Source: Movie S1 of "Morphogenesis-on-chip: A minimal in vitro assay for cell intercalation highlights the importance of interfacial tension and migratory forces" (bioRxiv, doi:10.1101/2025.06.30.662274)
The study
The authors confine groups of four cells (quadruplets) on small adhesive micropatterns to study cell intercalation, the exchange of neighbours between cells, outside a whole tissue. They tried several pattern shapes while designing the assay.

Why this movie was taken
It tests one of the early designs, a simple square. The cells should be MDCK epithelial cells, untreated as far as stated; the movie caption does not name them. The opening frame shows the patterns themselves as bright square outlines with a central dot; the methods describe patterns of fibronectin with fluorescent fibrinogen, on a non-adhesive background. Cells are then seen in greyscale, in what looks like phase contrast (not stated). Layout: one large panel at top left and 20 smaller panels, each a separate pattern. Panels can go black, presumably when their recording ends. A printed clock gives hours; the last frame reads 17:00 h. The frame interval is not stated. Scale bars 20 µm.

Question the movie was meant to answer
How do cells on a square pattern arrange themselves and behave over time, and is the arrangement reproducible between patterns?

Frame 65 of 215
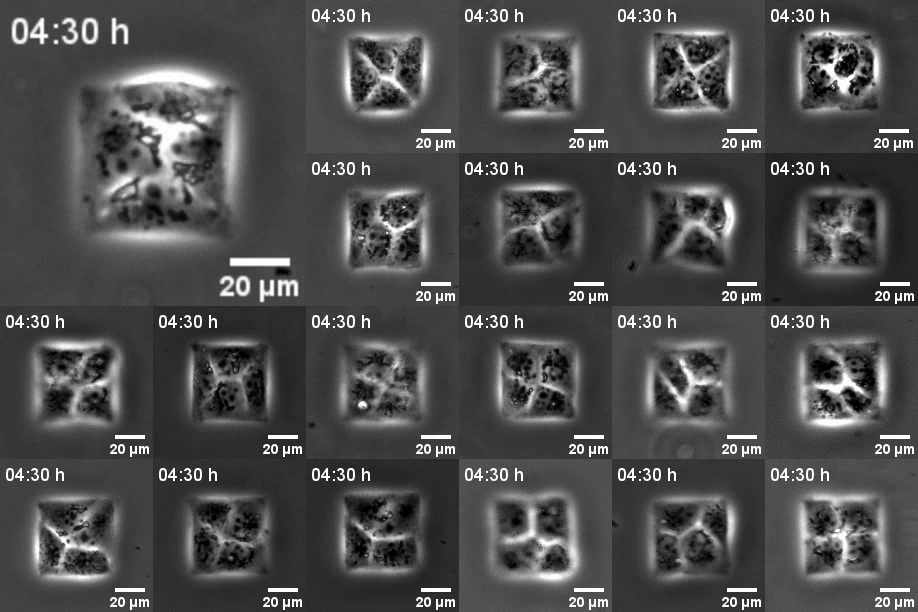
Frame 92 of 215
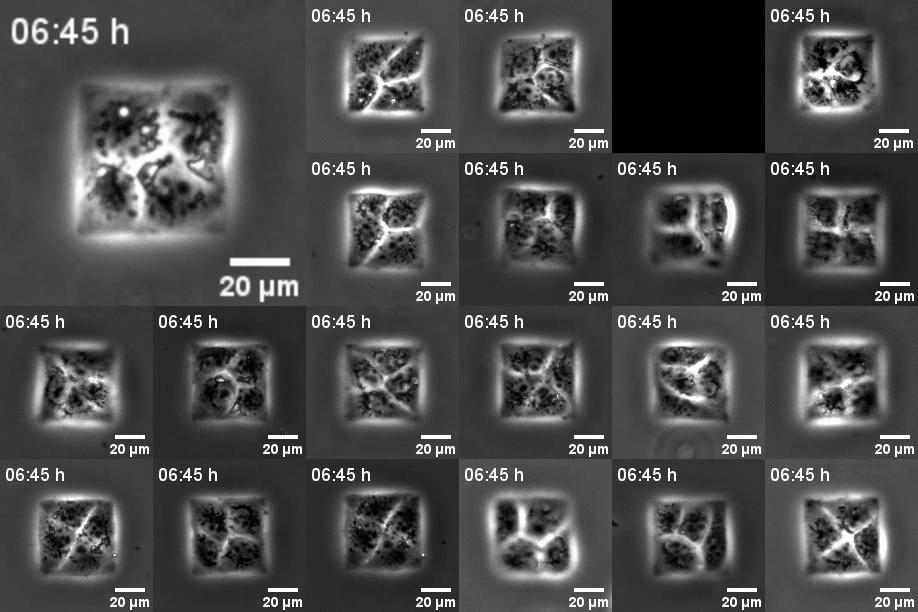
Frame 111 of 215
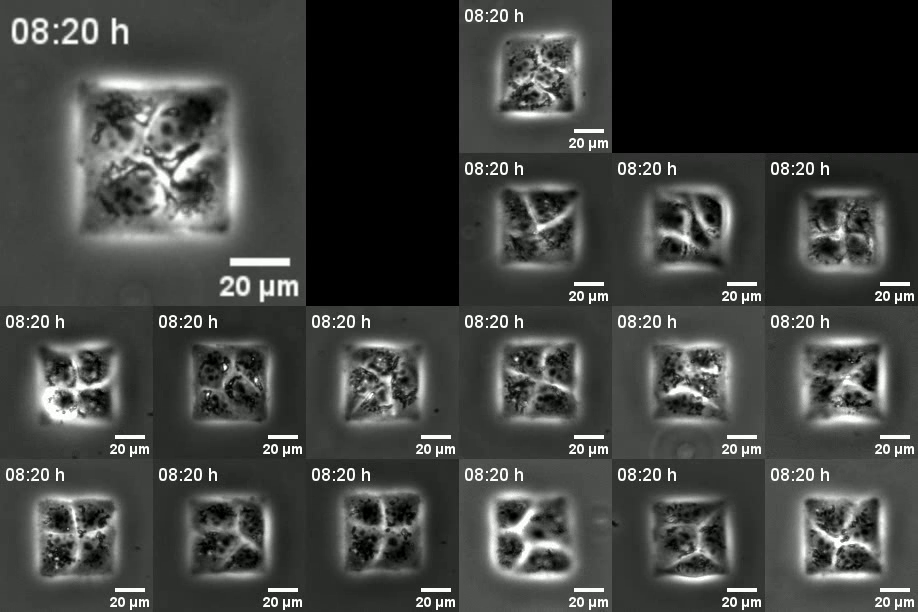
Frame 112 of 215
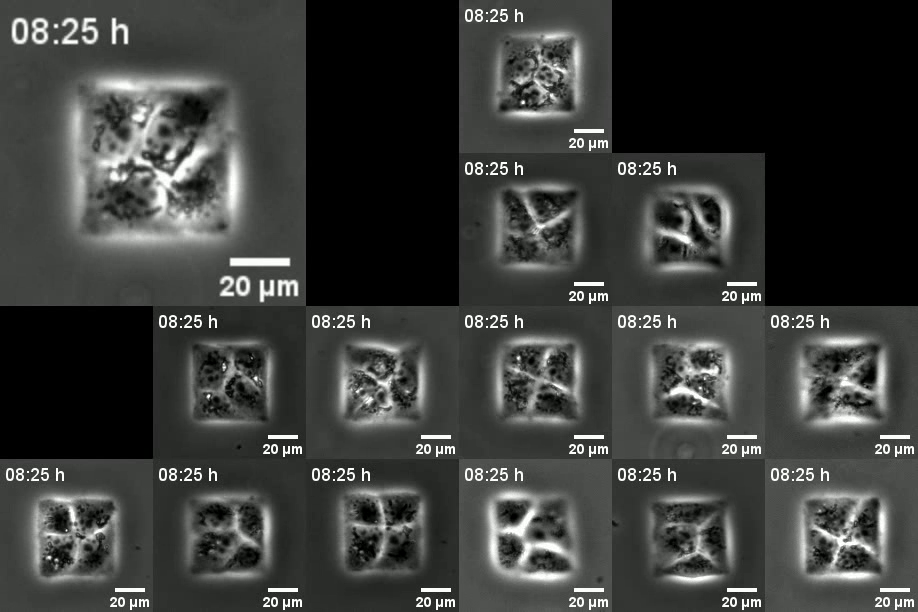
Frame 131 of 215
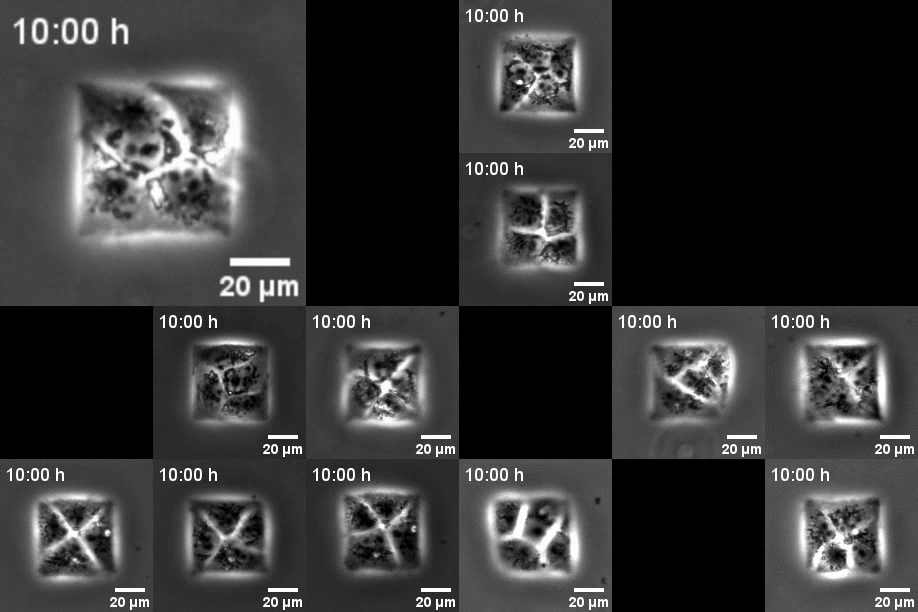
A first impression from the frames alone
Neighbour exchange by a cell crawling along the adhesive rim, repeated about four times in the same rotational sense. Seen: a wedge-shaped cell releases one stretch of the perimeter and slides clockwise between two neighbours. These part, and another pair makes contact behind it (about 04:30, 07:00, 10:45 and 12:20). Established: a textbook T1 shrinks a central junction under actomyosin tension. Inference: here the exchange is driven from the cell-matrix edge, by cells that fail to lock into solid-body rotation. Repetition in one sense suggests a persistently polarised cell or a shear-yielding group, so rotation and intercalation may be two outcomes of one drive, set by cell-cell adhesion. It is one group, and cell identities were followed by eye.

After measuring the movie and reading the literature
Rotating confined cells sometimes overtake a neighbour
In one four-cell group turning on a square of adhesive protein, cells passed one another and changed neighbours in three completed events and one unfinished event; each time one cell appeared to be cut off from the outer edge for a while.

The cause cannot be tested in this movie: there is no traction, actin, myosin or depth information. What follows is a description of motion in one group.

Four presumed MDCK cells on a square usually circle together, as the authors say in one sentence. I followed where cell-cell junctions cross a square ring inside the edge. Median net rotation in 20 small panels was about 0.7 turn, in either sense; on the cross pattern of Movie S4 none exceeded 0.21 turn.

In the panel under question, junctions first turn clockwise together. Then one cell, L, settles in the bottom-left corner for about nine hours while the others keep moving. Twice, the junction ahead of the next cell reverses as the one behind catches up, and the two merge (about 4:10 and 6:15 h). In the pictures the cell between them loses the bottom edge, appears surrounded by its three neighbours, and opens onto the edge beyond L. Near 10 h a third exchange differs: B slides clockwise along the right rim outside T, which is enclosed and later reopens. A fourth begins near 12 h and is unfinished when the panel ends. So three of four exchanges are complete.

The neighbour changes are real, and the first reader saw the main point, with three corrections. In two of four events the wedge leaves the rim instead of crawling along it. The overtaker moves clockwise in all four, but the wedge is overtaker in two and overtaken in two. The group has not failed to rotate: it made 1.2 turns, fourth largest of 20, though it slowed.

My account is unequal rotation, with faster cells passing slower ones. Several measurements limit it. The stalled cell L accounts for only two of four events. Edge release clearly precedes loss of the old contact in two of three completed events; in the first the order is unresolved. In the second, L spreading backwards supplies as much closure as the passing cell. Contractile squeezing therefore remains possible. The ring lies inside the true edge, and a thin basal sheet invisible in phase contrast could keep an 'enclosed' cell attached.

One group of 20 shows this clearly; two others hint at it. The paper's T1 acts through the central junction while all cells keep the edge; I found no description of this other route there. The nearest paper I opened reports that rotating cell pairs on squares sometimes stop and rearrange. What remains new is the route in four cells, seen in one group: a small variant of known behaviour. Labelled membranes with traction maps would decide it.

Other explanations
1. Wedge cell crawls along the rim and drives the exchange (the reader). Seen for B, not the wedge, in E3. Against: in 2 of 4 events the wedge gives up the rim. About 15%.
2. Contractile squeezing: the wedge rounds up and neighbours spread under or around it. For: domed, bright-ringed outline at f84-87 and f153-166; the backward spreading of L. Against: does not by itself explain the common sense. Needs actin/myosin, not available; about 30%, may coexist with the best explanation.
3. Apparent enclosure only: a thin basal lamella may stay on the rim, invisible in phase contrast. Needs a membrane label and Z; about 35% for at least one event. It weakens 'loses the edge' but not the change of cell order.
4. Identity error: low for E1-E2 (every frame of E1-E2 displayed); moderate through f100-126, where outlines are blurred; this would affect which cell is which in E3-E4. About 10%.
5. Video artefact or drift: unlikely; motion is continuous across frames.

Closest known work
Nearest: PMC4824460 (opened, passages): pairs on square or circular patterns rotate persistently and 'occasionally rotation can stop and cells rearrange'. Same: confined rotation interrupted by rearrangement. Left as new: four cells, with the rearrangement resolved as one cell passing another via a transiently enclosed state, without the rotation stopping.
PMC6992385 (opened, passages): small adhesive groups on circular islands rotate persistently; shape fluctuation and cell-cell friction modelled. Differs: group statistics, no overtaking in passages read.
PMC4686989 (opened, passages): model of confined rotation allowing T1 neighbour changes. Differs: model of larger sheets.
PMC9943890 (opened, passages): T84 colony rotation, largely solid-body; cites reduced synchronised rotation on lowering adhesion. Same adhesion idea as the reader's.
PMC4682055 (not opened; abstract opening): junction remodelling accompanies epithelial rotation in the fly. Differs: myosin-polarised tissue.
Ten searches found no description of the enclosed-cell exchange, but cover only titles and abstracts of open papers.

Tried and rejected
Watershed of the four cells leaked through the rim halo; its contact lengths were discarded, so contact loss rests on outlines read by eye. Peak tracking of the E1 trailing foot jumped at f48-54 and was not used there. E3-E4 feet were not peak-tracked. Net turns may be too small in r3c3, r4c1, r4c3, r4c5, whose automatic centres were off. S4 used a smaller ring (18-21 px against 24-27) because its edges are concave. Foot mergers in other panels were judged by eye, not by a blind count; ordinary central T1s were not counted. 'Rotation and intercalation as alternative outcomes' not supported: this group does both. Adhesion dependence and traction cannot be tested here.

